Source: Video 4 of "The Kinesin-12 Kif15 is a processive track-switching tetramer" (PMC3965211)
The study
The authors purify full-length human Kif15 and the spindle protein Tpx2 from insect cells and study them outside cells, with single-molecule TIRF microscopy, a laser trap and biochemistry, to learn how the motor interacts with microtubules.

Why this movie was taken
It is a microtubule gliding assay, with purified proteins and no cells. Kif15 motors are bound to the surface and are not visible; the white rods are fluorescent microtubules stabilised with GMP-CPP (a GTP analogue that is not hydrolysed). Single panel, one channel. No Tpx2 is mentioned for this assay. The paper does not give the detailed conditions (motor density, ATP, microtubule dye, whether the motor carried GFP) for this movie. The printed clock runs from 0.5 to 180 s over 360 frames, so about 0.5 s per frame. Scale bar 5 µm. Video 5 carries the same caption.

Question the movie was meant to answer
How do microtubules behave over time on a surface carrying Kif15, and do they change position or orientation?

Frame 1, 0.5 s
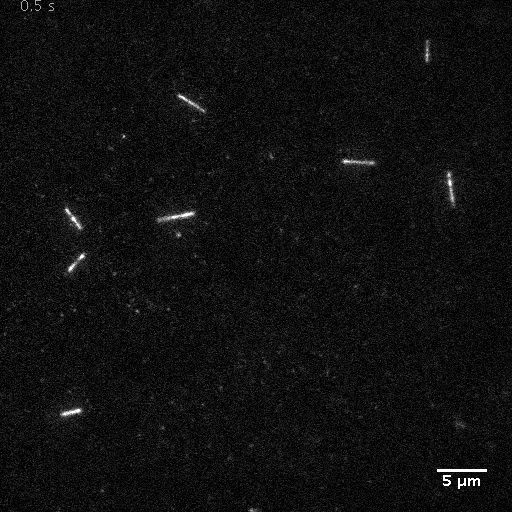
Kif15 is a mitotic kinesin that, in dividing human cells, helps keep the two spindle poles apart. Here it is isolated from the spindle and fixed to a surface, where it cannot be seen. From other work, Kif15 hydrolyses ATP to step toward microtubule plus ends. An anchored motor should therefore push its filament along with the minus end leading. GMP-CPP stops the tubulin lattice from depolymerising, so later displacement should reflect transport or loose tethering rather than growth or shrinkage. The assay asks whether the motors drive directed gliding, and whether they also let filaments turn. Many motors along a filament would tend to fix its heading, whereas a single attachment could act as a pivot.

At the start, eight well-separated microtubules, about 2–4 µm long, lie straight and at varied angles, with no shared alignment. They are sharp along most of their length, which suggests they are held close to the surface, presumably by Kif15, though one frame cannot exclude nonspecific sticking. None cross, so each can initially be read as an independent test of the motors beneath it. Brighter stretches probably reflect uneven dye incorporation and could serve as marks for tracking. Polarity, speed and motor activity cannot yet be judged.

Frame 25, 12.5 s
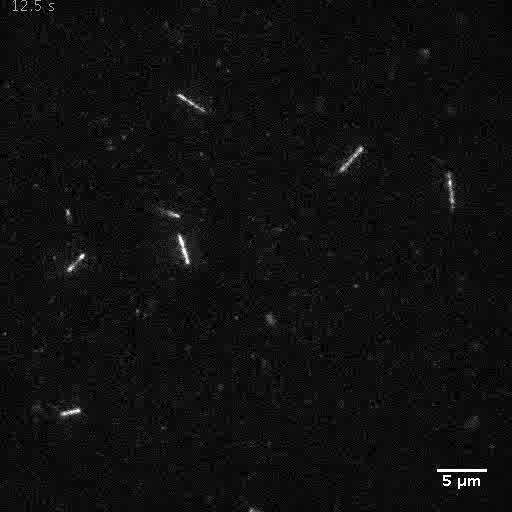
Several microtubules are now held loosely enough to swivel, and one also appears to glide. The long central filament slid lengthwise by roughly 1 µm between about 4.5 and 10.5 s, near 0.15–0.2 µm/s. Plus-end-directed Kif15 would make its leading end the minus end. By 12.5 s it has turned and its leading part has faded, probably lifting out of the surface illumination while a motor holds it near the trailing, presumably plus, end.

Just below it, a spot that was probably the tethered end of a raised microtubule became a full filament by 4.5 s. The filament pivoted about that end, then settled, perhaps through a second attachment. Another microtubule, to the right of centre, swings back and forth while its lattice shifts to and fro by up to about 0.9 µm through one crossing point. Thermal motion about one weak contact could produce both. The upper of the left-hand pair repeatedly shortens to a stub and returns by tilting, not depolymerising. The uppermost filament turned, slid by about 0.9 µm between 7 and 8 s until its contact lay near its upper end, and now leaves only a faint spot, so it has tilted away or detached.

The others barely move; Kif15 or nonspecific sticking could hold them. The earlier inference was too strong: a sharp outline does not show attachment along the length.

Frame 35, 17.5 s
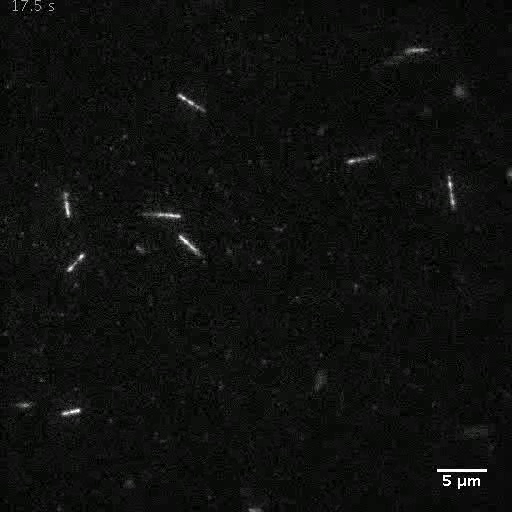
Two microtubules now slide lengthwise through what looks like a single anchoring point while swivelling about it, the behaviour expected when one motor, or a tight cluster, carries a filament. The upper microtubule of the left-hand pair returns from its stub, then between about 15 and 17.5 s slides upward by about 1.9 µm, near 0.75 µm/s, until the anchor lies about 0.6 µm from its trailing end. The one right of centre backs up by about 0.9 µm until 13.5 s, then reverses and slides rightward by about 1.8 µm at roughly 0.45 µm/s while turning, ending near its trailing tip. Both moves are faster than the earlier slide. With the reversal, they suggest that diffusion through a weak attachment may add to Kif15 stepping, so polarity cannot be read safely from direction.

The central filament stays held at one end while the rest dips in and out of illumination. Its lower neighbour still pivots, so it had not settled as I suggested. The uppermost filament reappears, indicating it had tilted away, not detached. The far-right filament slips about 0.2–0.3 µm along its axis near 13.5 s without turning, so its hold also yields a little. Three others stay fixed.

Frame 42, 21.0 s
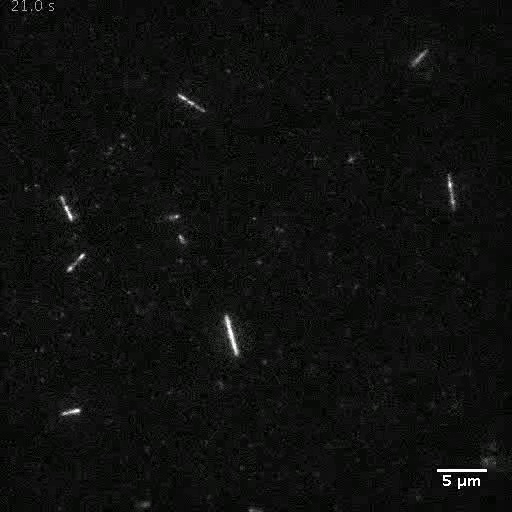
A free microtubule about 4 µm long is delivered to the surface just below the central pair. It appears by 18.0 s, fades and returns twice in nearly the same place, then lies sharp along its length at 21.0 s. A first weak contact, perhaps through Kif15, could hold it while it rises and falls, but nonspecific sticking or hovering without any bond remains possible. Other blurred filaments appear and vanish, so solution supplies fresh candidates.

The filaments already present show tethering rather than gliding. The central one, its lower neighbour and the one right of centre each keep one end in place while the rest tilts out of illumination, the last two to little more than a spot. The uppermost swings roughly 40° about one end, with no clear lengthwise slide.

The upper left-hand microtubule also turns, but its ends swing in opposite directions, so its pivot lies inside the filament, not at the trailing end I proposed. The other four stay fixed.

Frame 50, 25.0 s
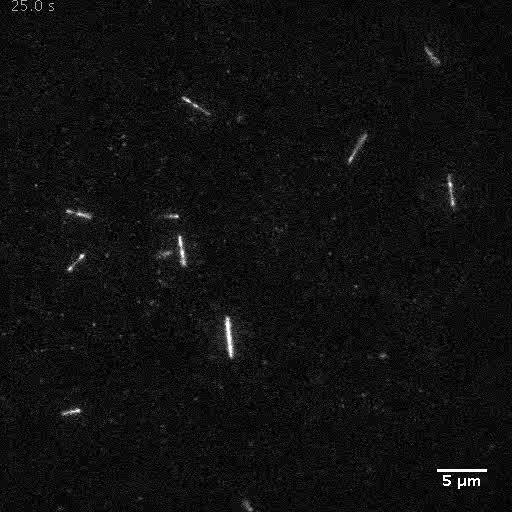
One of the filaments that had looked fixed, the upper one left of centre, now slides. It moves lengthwise by about 0.5 µm along its own axis without turning, but unevenly: about 0.2 µm near 21.5–22 s, and another 0.3 µm in the last half second. A constant heading fits more than one contact along the lattice. The short jumps fit contacts that let go and catch again, or axial diffusion, at least as well as steady Kif15 stepping.

The upper left-hand microtubule instead turns by about 50° and shifts back through its pivot by roughly 1.4 µm, undoing most of its earlier upward slide. This second reversal strengthens the case for a weak attachment that lets the lattice diffuse.

The hinges remain very flexible. The uppermost filament rises to a spot, then tilts back down nearly 90° away, and the two filaments reduced to spots return almost full length from the same ends. The newcomer stays sharp and turns slightly about its upper end, so it is bound, not hovering. A short visitor disappears within about 2 s.

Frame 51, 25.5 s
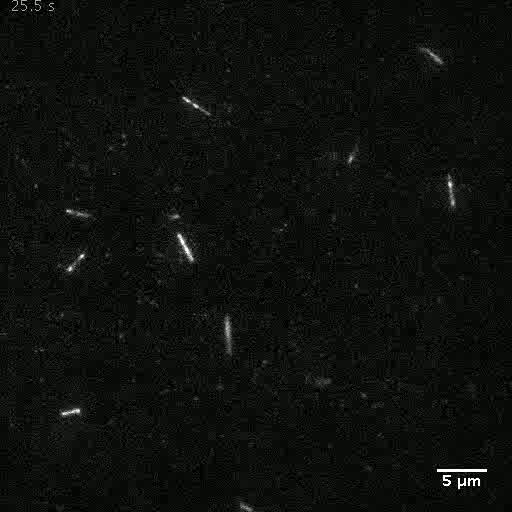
The newcomer below the central pair now loosens its hold on the surface. It fades and blurs along its whole length within half a second while barely changing place or heading, so both ends have risen together rather than one tilting about the other. My statement that it was bound, not hovering, was too firm: it may have let go, or may still hang from a flexible contact that cannot be seen. The next frames should tell, since a tether would bring it back to the same place.

The hinged filaments behave differently, each keeping one end in place. The lower of the central pair turns about 20° around its upper end at unchanged length, so it rotates in the surface plane. The central filament and the one right of centre shrink to stubs at their anchored ends, meaning their free ends have lifted. Swings this fast fit thermal motion about flexible tethers, probably Kif15, rather than stepping. The filament upper left of centre stays where its last shift left it, with no further measurable slide in this half second.

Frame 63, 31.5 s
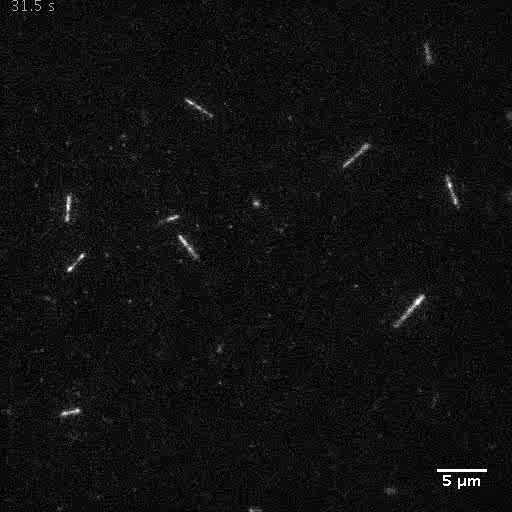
The upper left-hand microtubule gives the clearest sign yet of one attachment acting as both pivot and sliding contact. It turns about 100° in 6 s, yet its lattice keeps crossing one fixed point, which shifts from beside one tip to more than 1 µm inward. Most of this slide falls between 26.5 and 29.5 s, near 0.4 µm/s, then it stalls. One Kif15, or a tight cluster, could step or diffuse along the lattice while leaving heading free; this filament's earlier reversals keep diffusion possible.

The filament upper left of centre slips back about 0.2 µm by 27 s, then jumps forward about 0.6 µm between 30 and 31 s, still without turning. Such stop-and-go movement suggests contacts that briefly give way.

The newcomer fades further, shows faintly at nearly full length once more at 26.5 s, and is gone by 27.5 s, so it probably detached. Another filament about 4 µm long lands near the right side by 31.0 s; whether it is the same one cannot be told.

The far-right filament swings about an internal point, so it is also loosely held. The one right of centre tilts back to full length, confirming it stayed tethered. The lower-left pair barely moves.

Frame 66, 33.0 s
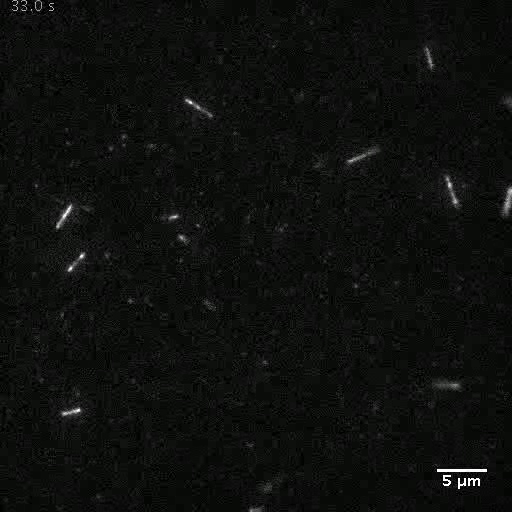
The second long microtubule, which had reached the surface near the right side, now leaves after a brief stay. It turns slightly, still nearly full length at 32.0 s, then shrinks within half a second to a steep, fading stub near its upper end and is gone by 33.0 s. One end therefore stayed close longer than the other, perhaps through a last weak contact, Kif15 or nonspecific. It may yet return. Blurred filaments also appear at the right edge and further below, so exchange with solution continues.

The upper left-hand microtubule swings back and forth by about 25–30° while its body shifts steadily lengthwise by nearly 1 µm, about 0.6 µm/s. Its slide has thus resumed after the stall, but stepping and diffusion still cannot be separated.

The one right of centre dims toward its lower end, then returns about 20° away. The central filament extends and shortens again, and its lower neighbour lifts to a spot by 33.0 s. Their anchored ends hold, so these are hinge motions. The lower-left pair stays fixed.

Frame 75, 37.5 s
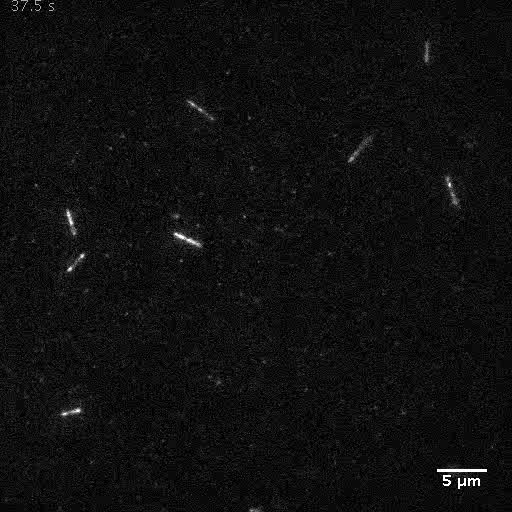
The upper left-hand microtubule has now slid until its anchor sits at its upper tip, and there it is held. That tip moves about 0.7 µm in the first half second, then stays put. The rest lifts to a stub and returns, swinging through about 45° between 36.0 and 37.5 s. Its sliding contact has become an end hinge. If Kif15 stepped to the plus end and lingered there, the held tip would be plus, but diffusion to the tip followed by sticking remains possible.

The uppermost filament now slides as well as pivots: it swings about 50° and back, then moves upward by roughly 0.6 µm after 35.5 s through a nearly constant crossing point.

The central filament and the one right of centre rise and return about their held ends; the latter swings through tens of degrees. The central filament's lower neighbour regains full length, perhaps shifting slightly through its contact. The filament upper left of centre moves on by about 0.3 µm between 35 and 37 s, always the same way and without turning. It now lies about 1.2 µm along its axis from where it held until 20 s. That is slow net transport in uneven steps, which stepping Kif15 or axial diffusion could give. Visitors at the right leave within seconds.

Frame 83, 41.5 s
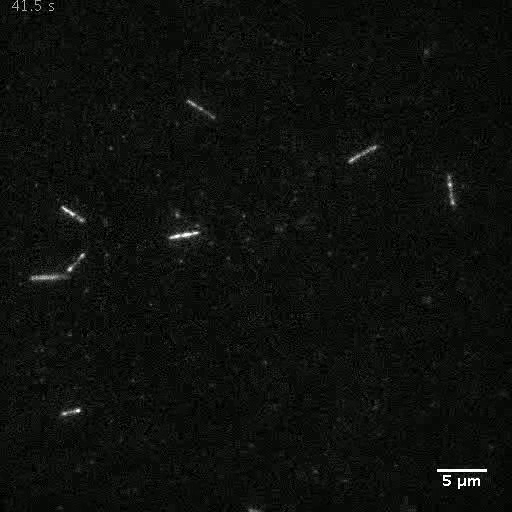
Two microtubules slide through their pivots at similar speeds, so one Kif15 contact can probably let a filament turn and move lengthwise. The upper left-hand filament lifts and returns, its upper tip in place until 39.5 s. It then slides about 0.5 µm back past the anchor by 41.5 s, near 0.3 µm/s, turned by about 45°. The end hinge was therefore temporary. This reversal weakens the idea that Kif15 had parked at a plus end and favours some diffusion. The central filament's lower neighbour turns steadily by about 35° around an internal point, then moves about 0.5 µm leftward, mostly after 40 s. Stepping or diffusion could drive that.

A microtubule about 4 µm long comes down beside the fixed lower left-hand one: blurred at 40.0 s, sharp by 41.5 s. Motors on the surface may have caught it, but the bond is untested. A short visitor near the centre is gone within 1 s.

The central filament stays raised as a spot, while the uppermost and right-of-centre filaments keep hinging. The lower-left filaments remain fixed.

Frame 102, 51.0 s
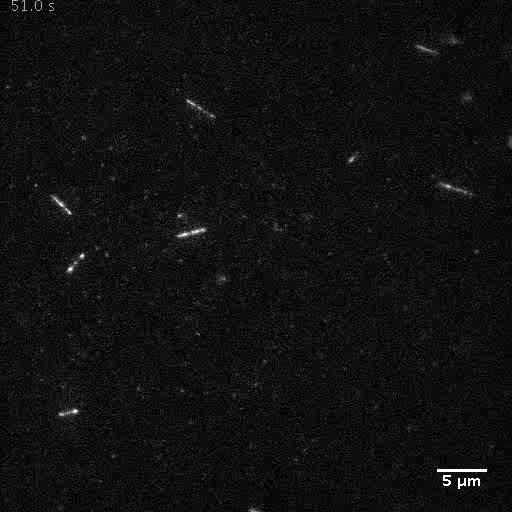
Kif15's sliding hinge now shows its clearest reversal. The upper left-hand microtubule keeps crossing one fixed point while it swivels. It first slips slowly down-right, about 0.7 µm between 43 and 48 s, until its upper tip reaches the anchor. It then runs back about 2.2 µm by 51 s, near 0.75 µm/s, leaving the anchor close to its lower tip. A single motor stepping steadily toward the plus end would not reverse, so diffusion through a weak contact probably contributes. Competing motors at one spot could also do it.

The uppermost filament tilts down from a spot, slides about 1 µm through its contact within a second near 46.5 s, and then turns by roughly 35° around a point near its middle. A jump this fast fits diffusion better than stepping.

The central filament's lower neighbour swings by about 30° and shuffles roughly 0.7 µm to and fro, ending with its left end near its pivot. The far-right filament turns about 65° around an internal point without obvious sliding, and from 48 s keeps its new heading. The right-of-centre filament repeatedly lifts about its held end.

The long microtubule that landed beside the fixed lower-left one is gone by 43 s, so any capture was brief. That lower-left pair still holds, apart from a 0.2 µm slip of the bottom one near 43.5 s.

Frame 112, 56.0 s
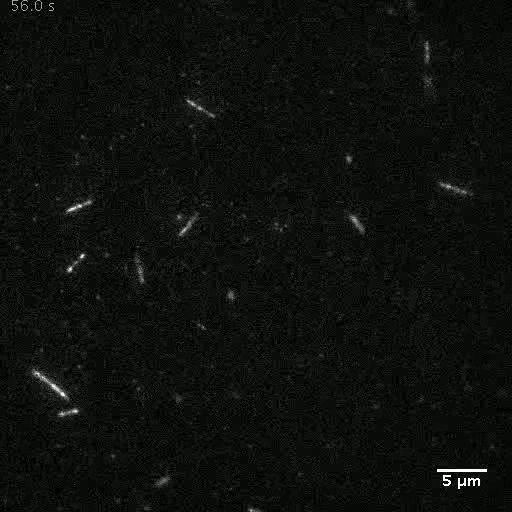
Kif15's sliding hinge reverses yet again. The upper left-hand microtubule turns by more than 80° and then swings partly back, while about 2 µm of lattice passes through its fixed crossing point. The tip that began close to the anchor moves away, quickly until 53.5 s (about 0.6 µm/s), then at less than half that rate, leaving the opposite tip almost at the anchor. This undoes the run just before it, so one motor stepping steadily cannot be the whole explanation; diffusion or competing motors must probably contribute.

Other filaments only pivot. The uppermost swings to and fro, then turns upright about a point near its middle. The central filament's lower neighbour holds its heading until 55 s, then swings about 40° around its left end, dimming as it partly lifts. The right-of-centre one extends and shrinks back to a spot.

A microtubule over 4 µm long hovers beside the fixed lower-left filament from 53.5 s and lies sharp by 56 s. Its capture is untested, and whether it is the earlier visitor is unknown.

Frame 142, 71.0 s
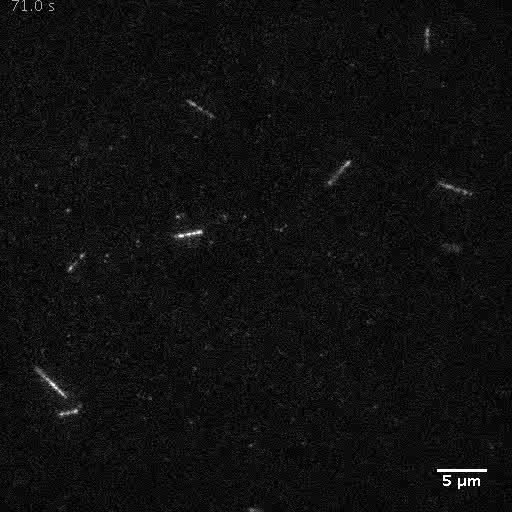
The uppermost microtubule gives the steadiest glide in some time. It holds still until 60 s, then moves upward along its own axis by about 1.2 µm in 4 s, near 0.3 µm/s, and stops with its lower end at the crossing point while its heading stays upright. No reversal is seen, so Kif15 stepping is a good candidate, though a free run of this length could also arise by diffusion. The steady heading suggests more than one contact, although this filament had been pivoting earlier.

The long newcomer at lower left now seems genuinely captured. It stays for the whole 15 s and swings by about 25° around its lower right end, with no net glide.

The upper left-hand microtubule has stopped sliding. It hinges on one tip, swings widely, then leaves only a faint spot from 65.5 s, so it has probably tilted up, though detachment is not excluded. The right-of-centre filament returns from a similar spot at full length by 71 s, but now lies on the opposite side of its anchor. It has probably tipped over its held end while raised. The central filament's lower neighbour lifts to a stub, then settles flat and sharp, turned by about 40°. The other visitors leave.

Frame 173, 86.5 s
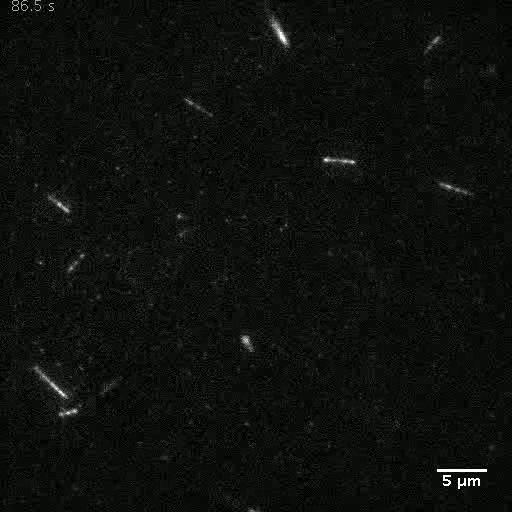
Kif15's slow glide of the uppermost microtubule has ended with the contact at the filament's trailing end, which now acts as a hinge. The lower end stays put while the rest leans left by about 60° by 76 s, fades, then returns leaning right at 86.5 s. I took its steady heading for more than one contact; this freedom suggests a single one remains. A motor that stepped to the plus end and stayed there would give this result, but polarity is unmarked.

The upper left-hand filament returns from its spot by 76 s, so it had not detached, and it hinges on its lower right tip without sliding. The right-of-centre filament sweeps over 100° about its held end, and the central filament's lower neighbour lifts to a faint spot by 86.5 s.

The captured long newcomer now keeps nearly one heading, perhaps through a second contact. The far-right filament is also still. New arrivals appear near the top and below centre, their attachment untested.

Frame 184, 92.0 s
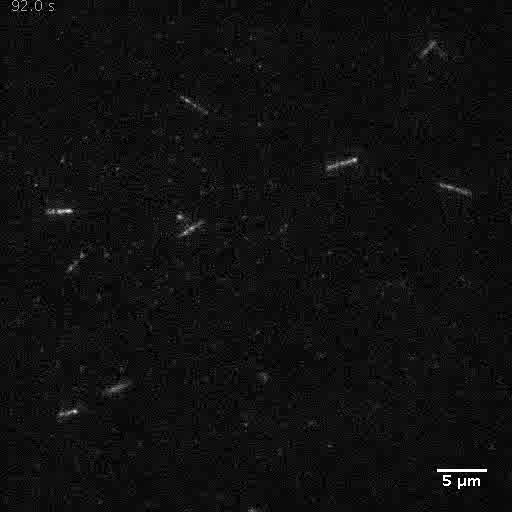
The long microtubule captured at lower left lets go after more than 35 s, so even a lasting bond, perhaps through Kif15, is reversible. It keeps its place and heading until 90.5 s, leaves only a faint trace at 91.0 s and is gone by 91.5 s. The bright visitor near the top leaves in the same half second, which hints at a shared disturbance such as flow, though coincidence is possible. Another filament hovers, still blurred, near the vacated site.

Three tethered filaments slide. The uppermost runs back down along its axis by about 1 µm by 89 s, near 0.4 µm/s. This reverses its earlier glide and weakens my suggestion that Kif15 had parked at its plus end; diffusion or an opposing motor could move it back. The upper left-hand one slides about 1.1 µm through its pivot between 87.5 and 90 s, swinging as it goes, and is half-way back by 92 s. The one upper left of centre, still since 37 s, creeps back by about 0.5 µm at constant heading.

Others only hinge: the one right of centre turns about 20–30°, and the central filament's lower neighbour returns to full length by 87.5 s. The short lower-left pair holds.

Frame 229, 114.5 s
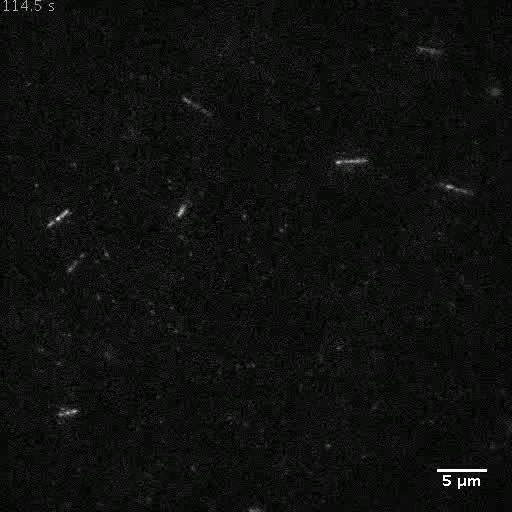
Kif15's contact with the right-of-centre microtubule now works as a sliding pivot. The filament turns through about 60°, yet keeps crossing one internal point, while its body shifts rightward about 1 µm by 98.5 s, back about 1.5 µm by 107 s, then right again by about 1 µm. It stays flat and in view throughout, so these are true slides. They favour diffusion or competing motors over one motor stepping steadily.

The uppermost microtubule slides leftward about 1 µm at steady heading between 98 and 102 s, near 0.25 µm/s, compatible with stepping, then lifts to a spot at its pivot and returns by 114.5 s, still tethered. The one upper left of centre creeps back a little further until 95 s, advances about 0.5 µm by 99 s, and then stays put.

The central filament comes partly down and crosses its lower neighbour repeatedly between 95 and 102 s, once as a clear X. The two then separate, so crossing alone does not bind them together. The lower one swings widely about its left end and fades out by 114.5 s, tilted or detached.

The upper left-hand filament lifts briefly, settles about 35° away by 96 s and stays put, perhaps through a second contact. Visitors leave, so most encounters still fail to make lasting bonds.

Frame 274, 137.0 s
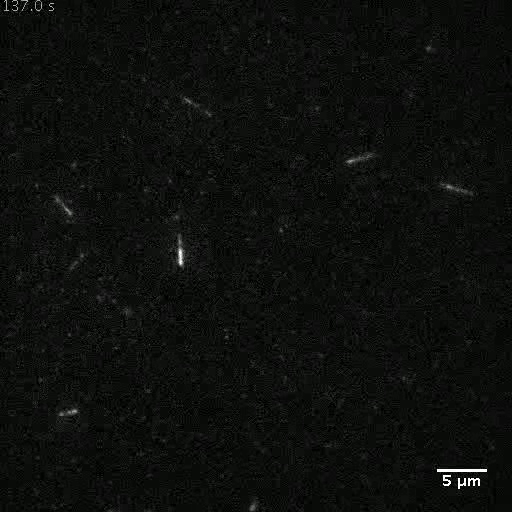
The upper left-hand microtubule breaks free of whatever had locked its heading and slides through its Kif15-like contact again. From 115.5 to 119.5 s the anchor shifts from its right tip to about 1.5 µm inward, near 0.35 µm/s, while the filament swings round. The slide then reverses in full view, bringing the same tip back to the anchor by about 125 s, at roughly 0.25 µm/s. By then the filament has turned more than 90°, and it dips out of illumination and returns about that tip. Diffusion or competing motors would allow this.

The central filament's lower neighbour returns in its old place by 117.5 s, so it had probably tilted away, not detached. It swings about its upper end, moves up about 0.5 µm by 133.5 s, then slides down by roughly 0.7 µm by 137 s at constant heading, near 0.2 µm/s. The downward run alone would fit slow Kif15 stepping, but the reversal again leaves diffusion open.

The right-of-centre filament slides right by about 1 µm by 116.5 s. Its left tip then becomes the hinge, since it shrinks to a spot there and returns. The uppermost swings nearly 80°, then rises to a spot, and the central filament stays mostly raised. A blurred visitor leaves within seconds; the remaining filaments hold.

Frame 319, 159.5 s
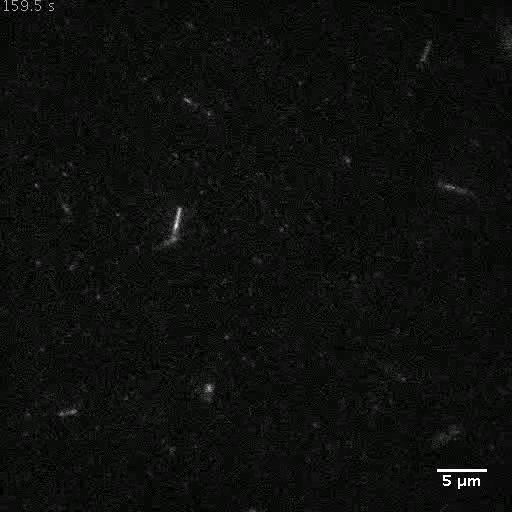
Kif15's contact with the uppermost microtubule lets the filament slide while still acting as a pivot. The filament shifts leftward by about 2 µm between 149 and 156 s, near 0.3 µm/s, passing almost end to end through one crossing point. By 159.5 s it has turned about 55° and slid almost half-way back, so diffusion or opposing motors still rival steady stepping.

The right-of-centre filament behaves differently. It points right at 148.5 s, shrinks to a spot at its anchor, then lies to the left from 155.0 s. It has probably tipped over its held end, although a slide while it was raised is possible.

The central filament comes down twice; by 159.5 s its upper tip lies nearly 1 µm beyond the anchor, which suggests a short slide. Its lower neighbour stops gliding and turns roughly 60° about its upper end. The two touch or overlap from about 152 s, but a motor bridge is unproven.

The upper left-hand one hinges on its lower tip, with one brief slip of under 1 µm and back near 153 s. The lower of the left-hand pair, flat until now, loses its upper right end from view after about 145 s. The stub left behind briefly extends again, so that end has probably lifted. The others hold.

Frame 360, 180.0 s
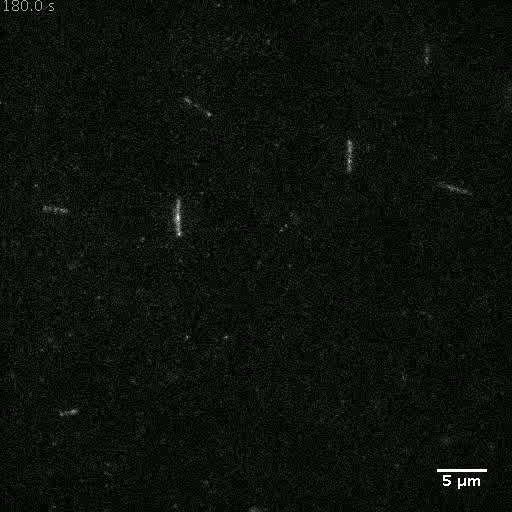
One contact, probably Kif15, lets the upper left-hand microtubule slide almost end to end, then straight back. The anchor passes from its lower tip at 165 s, through its middle, to its upper left tip by 169.5 s, about 2 µm near 0.5 µm/s. The filament rises to a spot, lies flat again at 173 s, and then slides the other way in view, about 2 µm between 173.5 and 175.5 s. That is near 1 µm/s and at nearly constant heading after 174 s. Such fast reversal favours diffusion.

The uppermost slides up about 1.4 µm between 161.5 and 164.5 s, then roughly 1 µm back after 172 s. The right-of-centre filament returns from a spot, stands upright by 172.5 s, and slides down about 0.9 µm by the end, unevenly.

The central filament drops back toward its anchor, then slides up by more than 1 µm between 162.5 and 167 s. Its lower neighbour stays joined near one end, then lies beside it and merges with it at 176 s into a rod about 1.5 times as bright as one filament. Kif15 crosslinks microtubules in other work, but chance overlap is possible. By 180.0 s the rod has dimmed, so the lower one has probably lifted.

Visitors leave, and three filaments hold. Over three minutes, the loosely held microtubules change both position and orientation, with frequent reversals rather than sustained gliding.

